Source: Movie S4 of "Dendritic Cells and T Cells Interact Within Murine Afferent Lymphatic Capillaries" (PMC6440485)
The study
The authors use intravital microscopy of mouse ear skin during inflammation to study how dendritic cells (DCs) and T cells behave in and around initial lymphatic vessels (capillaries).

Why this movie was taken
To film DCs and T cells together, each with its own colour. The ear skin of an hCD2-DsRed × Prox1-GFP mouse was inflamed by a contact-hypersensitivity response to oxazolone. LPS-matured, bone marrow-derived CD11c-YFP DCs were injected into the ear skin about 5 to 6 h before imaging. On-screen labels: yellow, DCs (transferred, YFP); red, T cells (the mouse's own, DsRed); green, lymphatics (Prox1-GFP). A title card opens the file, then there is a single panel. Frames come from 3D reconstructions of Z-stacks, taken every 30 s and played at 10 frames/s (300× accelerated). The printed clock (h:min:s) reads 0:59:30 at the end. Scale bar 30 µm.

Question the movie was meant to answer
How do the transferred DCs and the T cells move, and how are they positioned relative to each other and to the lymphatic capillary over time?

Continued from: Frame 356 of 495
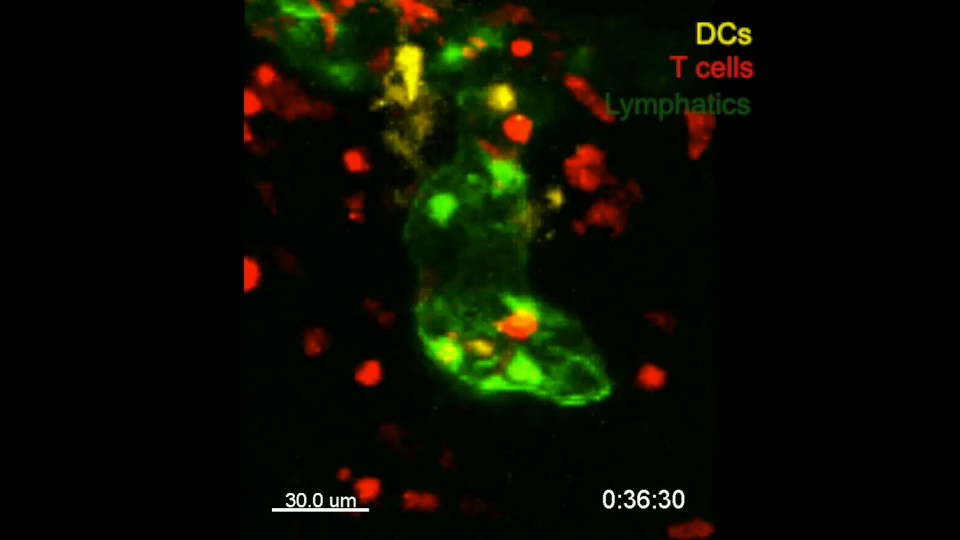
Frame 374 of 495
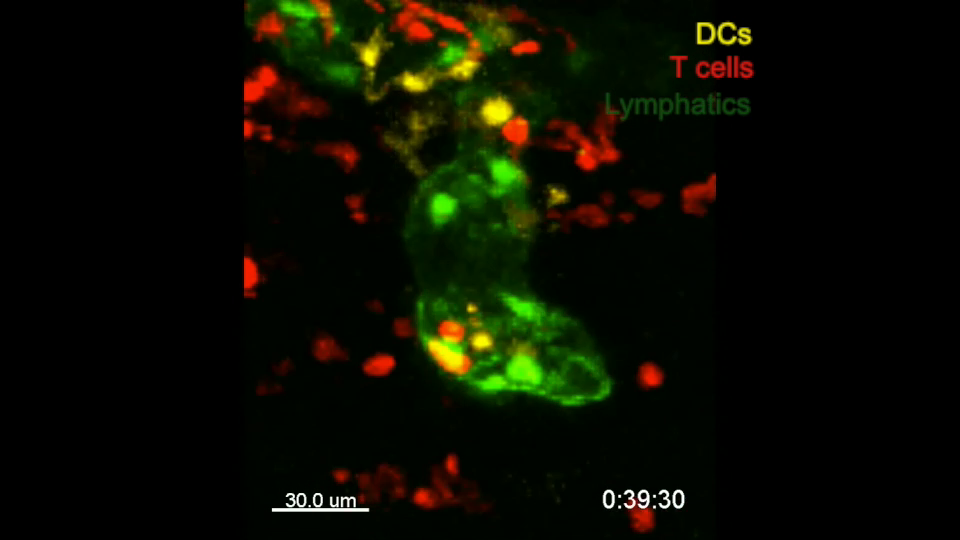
The lower sac's T cells again gather around YFP-positive material while still crawling. One T cell emerges from over the bright endothelial cell body near the wall and, from 38:00 to 39:30, stays about 8–10 µm from a compact YFP body, nearly touching it. The other leaves the far wall, dims as it crosses to the lower wall between 37:30 and 38:30, then crawls about 11 µm in 1 min to that endothelial cell body, which suggests it follows the vessel's curved inner surface.

The uncertainty about the sac's YFP patches narrows: the central one persists as a compact body, about 6 µm wide, where the marked DC had faded, so it is probably that DC, while the wall patch is better explained by DsRed over Prox1-GFP.

At the neck, the rounded DC moves to the stationary T cell and overlaps its edge from 38:00, so here the DC makes the approach. The large DC stretches or separates into bodies spanning some 30 µm along the neighbouring lymphatic, while T cells outside elongate toward the sac's shoulder.

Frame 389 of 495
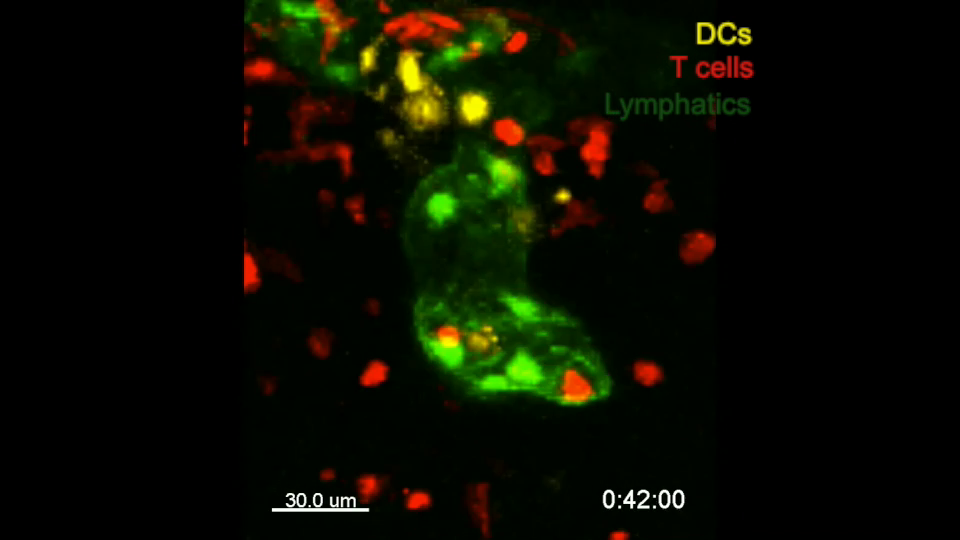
A T cell in the sac crawls past the YFP-positive body without stopping and reaches the blind tip. It leaves the wall by 40:00, overlaps the YFP site, moves off by 40:30 and covers about 40 µm by 42:00, at roughly 16 µm/min. Its sustained speed argues against capture by the DC, and its path along the far wall, opposite to expected drainage, again favours active crawling. The endothelial cell bodies it crosses look YFP-like only during overlap, confirming the earlier DsRed-over-Prox1-GFP reading.

The YFP body stays put, but is dim and speckled by 42:00. It may be a changing DC process, a depth change or debris, so calling it persistently compact was premature. The second T cell stays about 10–13 µm away, moving little, which shows slowing without clear contact.

At the neck, the rounded DC separates from the stationary T cell by 40:00, ending a contact of about 2 min. The stretched DCs shorten into compact bodies near the neck, with no clear entry.

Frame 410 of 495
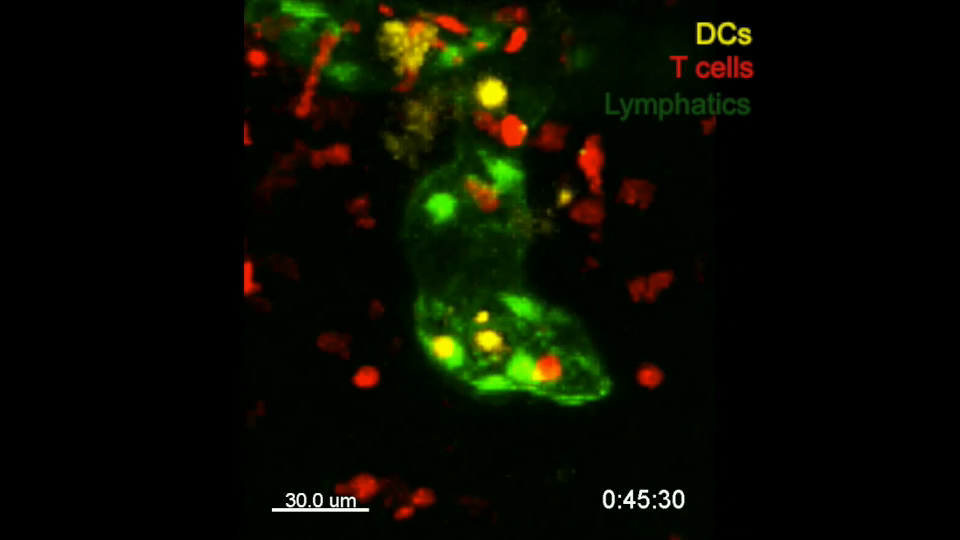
The YFP body in the sac again looks like a living DC, and a T cell makes another short contact with it. The body brightens and compacts to about 7 µm by 43:00 while a small YFP speck, perhaps a process or fragment, shifts around it, so debris is now less likely. The T cell that had slowed nearby presses against it from 42:30 to 44:00, then by 45:00 backs onto the wall's endothelial cell body, about 15 µm away. Slowing thus preceded a touch of under 2.5 min, not arrest.

The T cell at the blind tip crawls about 18 µm up the opposite wall by 43:30, then doubles back, patrolling the closed end. A third T cell separates from an endothelial cell body in the upper sac and elongates. It was probably already there, so entry is not shown.

At the neck, the rounded DC touches the stationary T cell again from about 43:00 to 44:00, then withdraws. The large DC gathers over the neighbouring lymphatic.

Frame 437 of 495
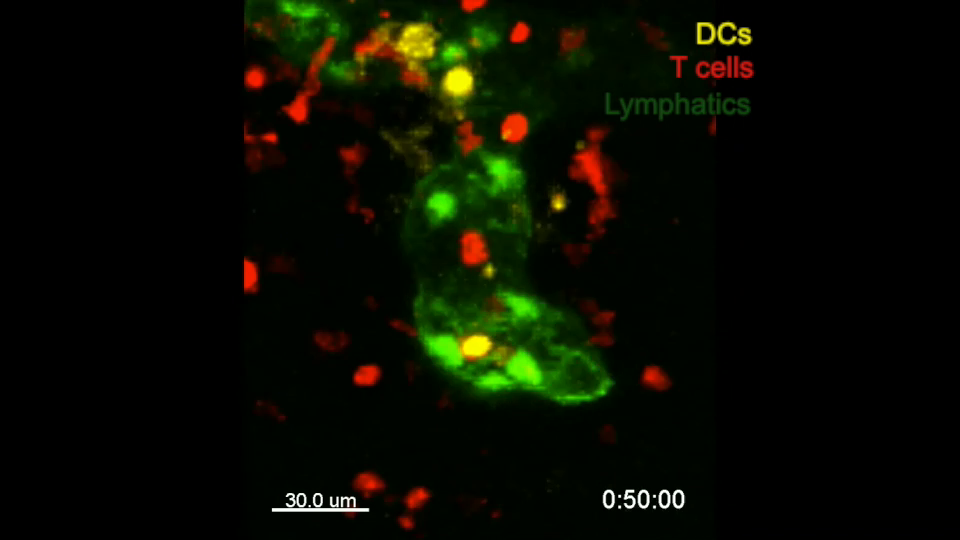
The marked region's DC receives its next T-cell visit, while the blind tip empties of T cells. The T cell on the wall's endothelial cell body emerges by 46:30, crosses about 9 µm in the 30 s after 47:30, and presses against the DC from 48:00. It stays there through 50:00, when only a rim of it shows beside the DC, so the contact has already lasted about 2 min. The DC itself shifts only a few micrometres.

The T cell near the tip moves back by 47:30, while the upper-sac T cell dims and descends. They converge in mid-sac, so which one is bright there at 50:00 is uncertain, but that cell moves some 16 µm toward the neck in the last minute. Travel in opposite directions again fits crawling.

A YFP speck also moves about 15 µm neckward from 48:30, ending just behind that T cell. The T cell may be towing DC material, reopening a possibility I had downgraded, but a moving DC process could look similar.

At the neck, the rounded DC withdraws toward the large DC; the round T cell stays put.

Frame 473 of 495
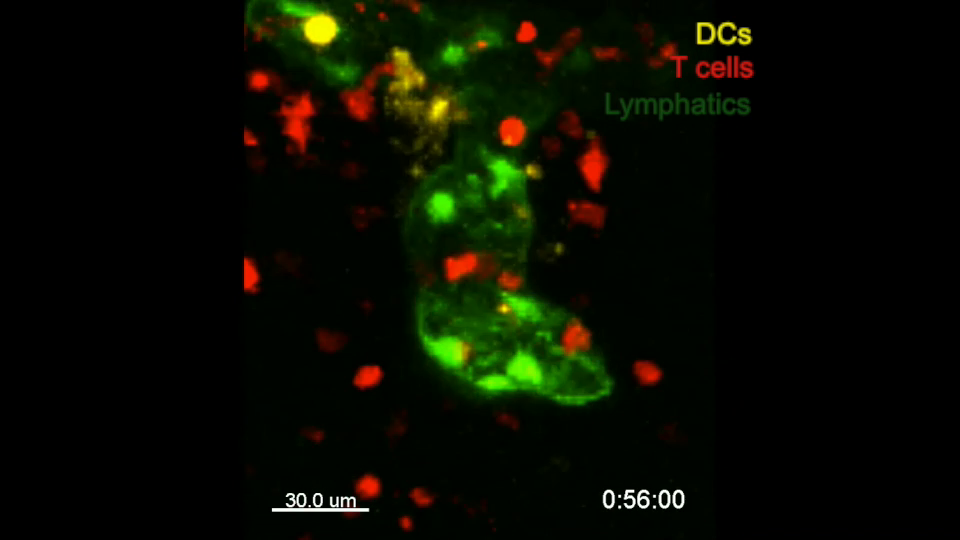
The most striking change is a burst of travel by the rounded DC near the neck. It slides about 28 µm along the neighbouring lymphatic between 50:00 and 50:30, stretched along its path, and another 16 µm by 51:00, then rounds up and nearly stops. It keeps its size and brightness throughout, so it is very probably one cell. At up to about 55 µm/min it far exceeds the 4–5 µm/min of DCs migrating in skin (PMC8161367), while the round T cell and endothelium beside it do not shift. Brief transport by lymph is the best explanation, though a luminal position is not shown.

In the sac, T-cell contact with the marked DC again ends without arrest. The T cell stays at the DC's side until about 52:00, roughly 4 min since 48:00, then moves off. The DC shrinks and dims beside the wall but remains detectable, probably after changing depth or spreading. By 56:00 that T cell has crept neckward, trailed about 9 µm by a YFP speck, so local following or towing stays possible. The mid-sac T cell probably loops through the upper sac over both endothelial cell bodies and returns by 55:00, at 14–17 µm/min, consistent with wall-guided crawling.

Outside, a dim T cell moves about 15 µm toward the tip and overlaps the outline from 55:00, a candidate for entry though it could lie above or below.

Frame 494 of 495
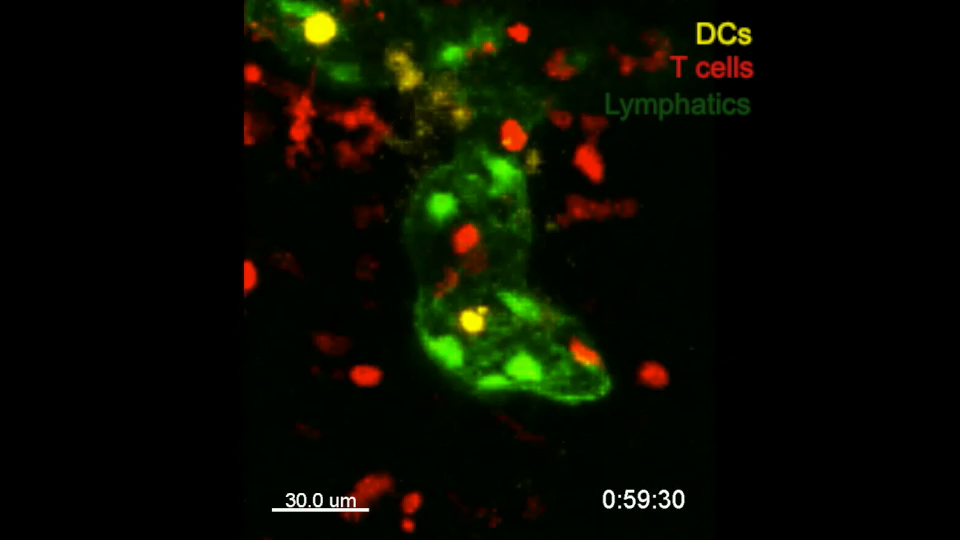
The marked DC probably persists as a living, motile cell, ending the hour without a T cell attached. Its dim body beside the wall's endothelial cell body brightens from about 57:00, compacts by 59:00, and ends about 10 µm deeper in the sac (about 3 µm/min). Because YFP was faintly present at that site until it brightened, this fits one DC changing shape and depth.

The YFP speck parts from the T cell it had trailed and ends against this DC. This weakens towing and favours a DC process or local fragment. That T cell ends about 14 µm from the DC. Mid-sac T cells gather around 58:00, then one elongates neckward and rounds up again, so T cells also bunch without a DC between them.

The candidate entrant elongates along the tip's wall, but crossing remains unproven. At the neck, the round T cell stays put; the rounded DC that had shot along the neighbouring lymphatic is still there, so its transport was a single burst.

Over the hour, T cells patrolled the sac quickly and repeatedly met the slow DC, with contacts lasting minutes and no demonstrated stable arrest.

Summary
In inflamed ear skin, T cells and transferred DCs shared a Prox1-GFP lymphatic capillary with a closed end, probably its blind tip. In other studies, CCL21 from the endothelium guides CCR7-bearing cells into such vessels, where they crawl and patrol; passive transport is usual only in downstream collecting vessels (PMC8161367).

T cells within the outline crawled at about 4–25 µm/min, turned at the walls and moved both toward the neck and toward the tip. The marked DC crept at up to about 3 µm/min, dimmed and brightened near the same place, and, if it is the same cell throughout, ended about 10 µm nearer the neck. T cells apparently touched it at 5:30, 8:30–11:00, 16:00, 42:30–44:00 and 48:00–52:00. A T cell also stayed with a separate YFP speck from about 20:00 to 29:30. Each association ended with separation.

At the neck, the large DC lay against a stationary round T cell from 1:00 to about 11:00, then withdrew. A rounded DC later slid some 44 µm along the neighbouring lymphatic in one minute (50:00–51:00). One T cell came through the neck into the sac outline (26:30–28:00), but no crossing of the sac's wall by a DC or T cell was clearly seen.

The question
The movie answers partly. Movement is clear: T cells patrol quickly and reverse direction, while the marked DC moves slowly, which favours active crawling over transport by lymph in the sac (0:00–5:30, 29:30–32:00, 39:30–43:30). The rounded DC's burst is the exception.

Relative position is less clear. T cells repeatedly approach the DC, touch it in projection for up to about 4 min and leave (4:30–6:30, 8:00–11:30, 42:30–45:00, 48:00–52:30). The DC is unattached at 16:30 and 59:30. Confinement within the Prox1-GFP outline supports a luminal position, but projection cannot prove it or confirm membrane contact. With few DCs, intermittent DC signal and possible identity swaps, the movie cannot separate attraction, adhesion and chance meetings, nor show antigen recognition. In other work, DC–T cell contacts in capillaries lasted longer when the T cells recognised cognate antigen (PMC8161367), so short contacts here fit a mixed T-cell population without a known antigen.

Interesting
1. The round T cell by the neck stays within about 3 µm of one spot for the hour, despite DC visits and a brief probe, and a few tissue T cells near the sac also barely move. They could be resident memory T cells or held by local antigen or adhesion. The immobility is clear; the cause is a guess. Test with CD69/CD103 staining, calcium reporters and MHC or integrin blockade.

2. The rounded DC moves at up to about 55 µm/min, then stops, while its neighbours stay still. This is roughly ten times the crawling speed of DCs in skin (PMC8161367) and suggests a brief pulse of lymph carrying a detached cell. The movement is clear; the luminal position and the cause are not. Test with a luminal tracer, faster optical sections and blockade of vessel contraction.

3. YFP specks move near the DC and T cells. One speck shifts after its T cell has left, and the final speck rejoins a DC, which favours a fine process or local fragment over T-cell towing, with low to moderate confidence. Test with faster, high-resolution imaging of a membrane-labelled DC and a viability dye.

